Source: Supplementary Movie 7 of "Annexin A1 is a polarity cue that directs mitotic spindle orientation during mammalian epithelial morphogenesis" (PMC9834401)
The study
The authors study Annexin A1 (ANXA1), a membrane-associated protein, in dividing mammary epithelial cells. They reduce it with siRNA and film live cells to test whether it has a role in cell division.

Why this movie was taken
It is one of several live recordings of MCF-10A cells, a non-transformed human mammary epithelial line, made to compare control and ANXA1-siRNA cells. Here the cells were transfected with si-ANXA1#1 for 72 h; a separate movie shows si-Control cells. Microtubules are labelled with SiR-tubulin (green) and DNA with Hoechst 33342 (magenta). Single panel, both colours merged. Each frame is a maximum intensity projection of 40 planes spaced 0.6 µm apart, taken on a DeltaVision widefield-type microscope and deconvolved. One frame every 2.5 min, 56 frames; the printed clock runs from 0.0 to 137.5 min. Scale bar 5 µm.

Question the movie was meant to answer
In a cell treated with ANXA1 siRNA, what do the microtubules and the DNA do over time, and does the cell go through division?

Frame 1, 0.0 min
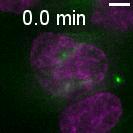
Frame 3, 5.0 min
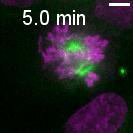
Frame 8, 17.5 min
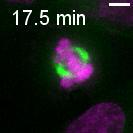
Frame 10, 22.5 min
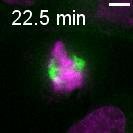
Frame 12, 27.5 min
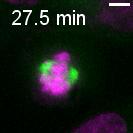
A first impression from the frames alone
A centrosome lodged in a nuclear cleft may strand chromosomes behind its pole from the moment the envelope breaks. Frames: at 0 and 2.5 min a streak of SiR-tubulin lies across an indentation of the nucleus, and at 2.5 min a small patch of Hoechst sits on the far side of it. At 5 min an aster and a chromosome group just outside it occupy nearly the same place. That group stays outside or beside the pole through prometaphase and merges with the main mass only by about 30–35 min. The other focus starts over the nucleus, so the two centrosomes are not on opposite sides of it at breakdown. Established: chromosomes lying behind a pole at breakdown are slow to align and are more error-prone in other human cells. Inference: the alignment problem may begin with nuclear shape and incomplete centrosome placement in prophase, before any cortical LGN pulling on a formed spindle. The notes record the outer group but do not trace it to the cleft.

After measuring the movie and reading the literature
Centrosome in nuclear cleft, chromosomes behind the pole
In one of four filmed cells, a dividing cell lacking Annexin A1, a lobe of the nucleus lay beyond a centrosome sitting in a cleft, and a clump of chromosomes then appeared behind that spindle pole and cleared within about 15 minutes, so it probably does not explain why the cell failed to divide.

Two tests this claim needs cannot be run: the z-stack at 0-7.5 min, and alignment time against starting geometry in many cells. The one comparison available speaks against the causal part.

What is seen, in one of four tubulin cells, is a starting geometry. Before envelope breakdown this ANXA1-siRNA cell has a deeply folded nucleus. A band of SiR-tubulin crosses its lower indentation and a Hoechst patch lies beyond it. The movie alone is weak: at 0 min there is no clear gap in the DNA profile, and at 2.5 min it is clear only towards the right. The paper's Fig. 4a prints the same cell better, with an oval lobe, a tubulin focus in the wedge, and apparent contact with the main nucleus. At 5 min a separate clump, about 7-8% of projected DNA signal, sits almost where the patch was and 1.6-2.2 um behind the pole until 10 min. That lobe became clump is an inference across an unfilmed 2.5 min, about 70%. A micronucleus or overlap in projection remain possible.

The first reading fails on timing. DNA beyond that pole falls from 11% at 10 min to 3% at 20 and 2% at 22.5 min, not 30-35 min; the arm that protrudes later comes from the opposite mass. The other centrosome is in a groove too.

Cause is untested. Movie 6, also ANXA1-siRNA, enters with a grooved nucleus. Its first usable frame after breakdown has the same projected pole separation, 6.2 um, and as much DNA behind the poles, about 10% each. Within one frame its poles reach 9 um and polar DNA drops below 1%; it aligns and divides with bridges. Movie 7 stays at 5.7-6.7 um, holds a plate-like array to about an hour, then loses it. So the amount of polar DNA is ordinary; slow clearance and a short spindle are what differ, in one cell against one, and tilt could shorten the projection. In the control, 7-8% clears to about 1% in 2.5 min.

An ANXA1 link is only a hint. Three of three chosen knockdown cells in Fig. 4a start grooved or heart-shaped and the single control does not, but outline solidity does not separate Movie 6 from control, and an LGN control nucleus also indents.

Nearest known work: centrosome-made invaginations at G2-M, with disturbed nuclear structure leaving centrosome placement intact (PMC10791920), and slow, error-prone chromosomes behind poles. What remains is one traced example, shown but, in the passages read, not discussed by the source.

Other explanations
1. Micronucleus instead of lobe (about 15%): oval with its own rim; against, it appears to touch the main nucleus. Micronuclear chromatids misaligned in 77.3% of RPE-1 cases without lengthening mitosis, whereas this clump joined the mass.
2. Projection overlap or a clump from elsewhere in the nucleus (about 15%): the gap is unfilmed and z is unknown; against, the neighbour nucleus stays intact and patch and clump coincide.
3. Ordinary polar chromosomes from short pole separation, whatever the nuclear shape (not exclusive, likely contributes): Movie 6 and the control have similar polar DNA at first.
4. A short, non-elongating or tilted spindle as the primary defect: best fit to the later failure, untested in 3D.
5. Dye or light toxicity: not excluded for this cell; the paper reports that 100% of 33 control cells completed mitosis with the same dyes.

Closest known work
Nearest: PMC10791920 (opened by passages), RPE-1: nuclear cues position centrosomes in prophase; cites centrosome-mediated envelope invaginations at G2-M; LBR-induced nuclear disruption did not disturb centrosome placement, which counts against the broader idea. Same: centrosome in an invagination. Left as new: one cell in which a chromosome clump behind a pole can be traced back to a lobe beyond the centrosome. PMC13258745 (opened by passages): chromosomes behind poles after NEBD, slower to leave without perinuclear actomyosin contraction; spindle elongation is discussed as another escape route. No cleft origin. PMC9101661 (review, opened by passages): centrosome prepositioning and polar chromosomes. PMC6051344 (opened by passages): micronuclear chromatids, a rival. PMC7262599 (opened, keywords gave no match) and PMC9300461 (search result only).

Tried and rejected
Nuclear outline solidity: in the main movie the outline merged with the neighbour (0.88, 0.81, unusable). Elsewhere control 0.961, Movie 6 0.969 and 0.960, Movie 8 0.937: the measure does not separate grooved Movie 6 from control, so the groove there rests on viewing, not on measurement. Otsu DNA outline to date merging: rejected, one object from 5 min onwards. Pole detection in Movie 6 at 12.5 min hit a corner pixel: discarded, so its first usable frame is 15 min. DNA beyond the upper pole of Movie 7 at 5-7.5 min changes with the region used, near the clock (0.1% in a check against 8% in a check at 7.5 min): not used. Movie 8 was not measured for polar DNA because it has three or more foci. Merge time of 30-35 min: rejected.

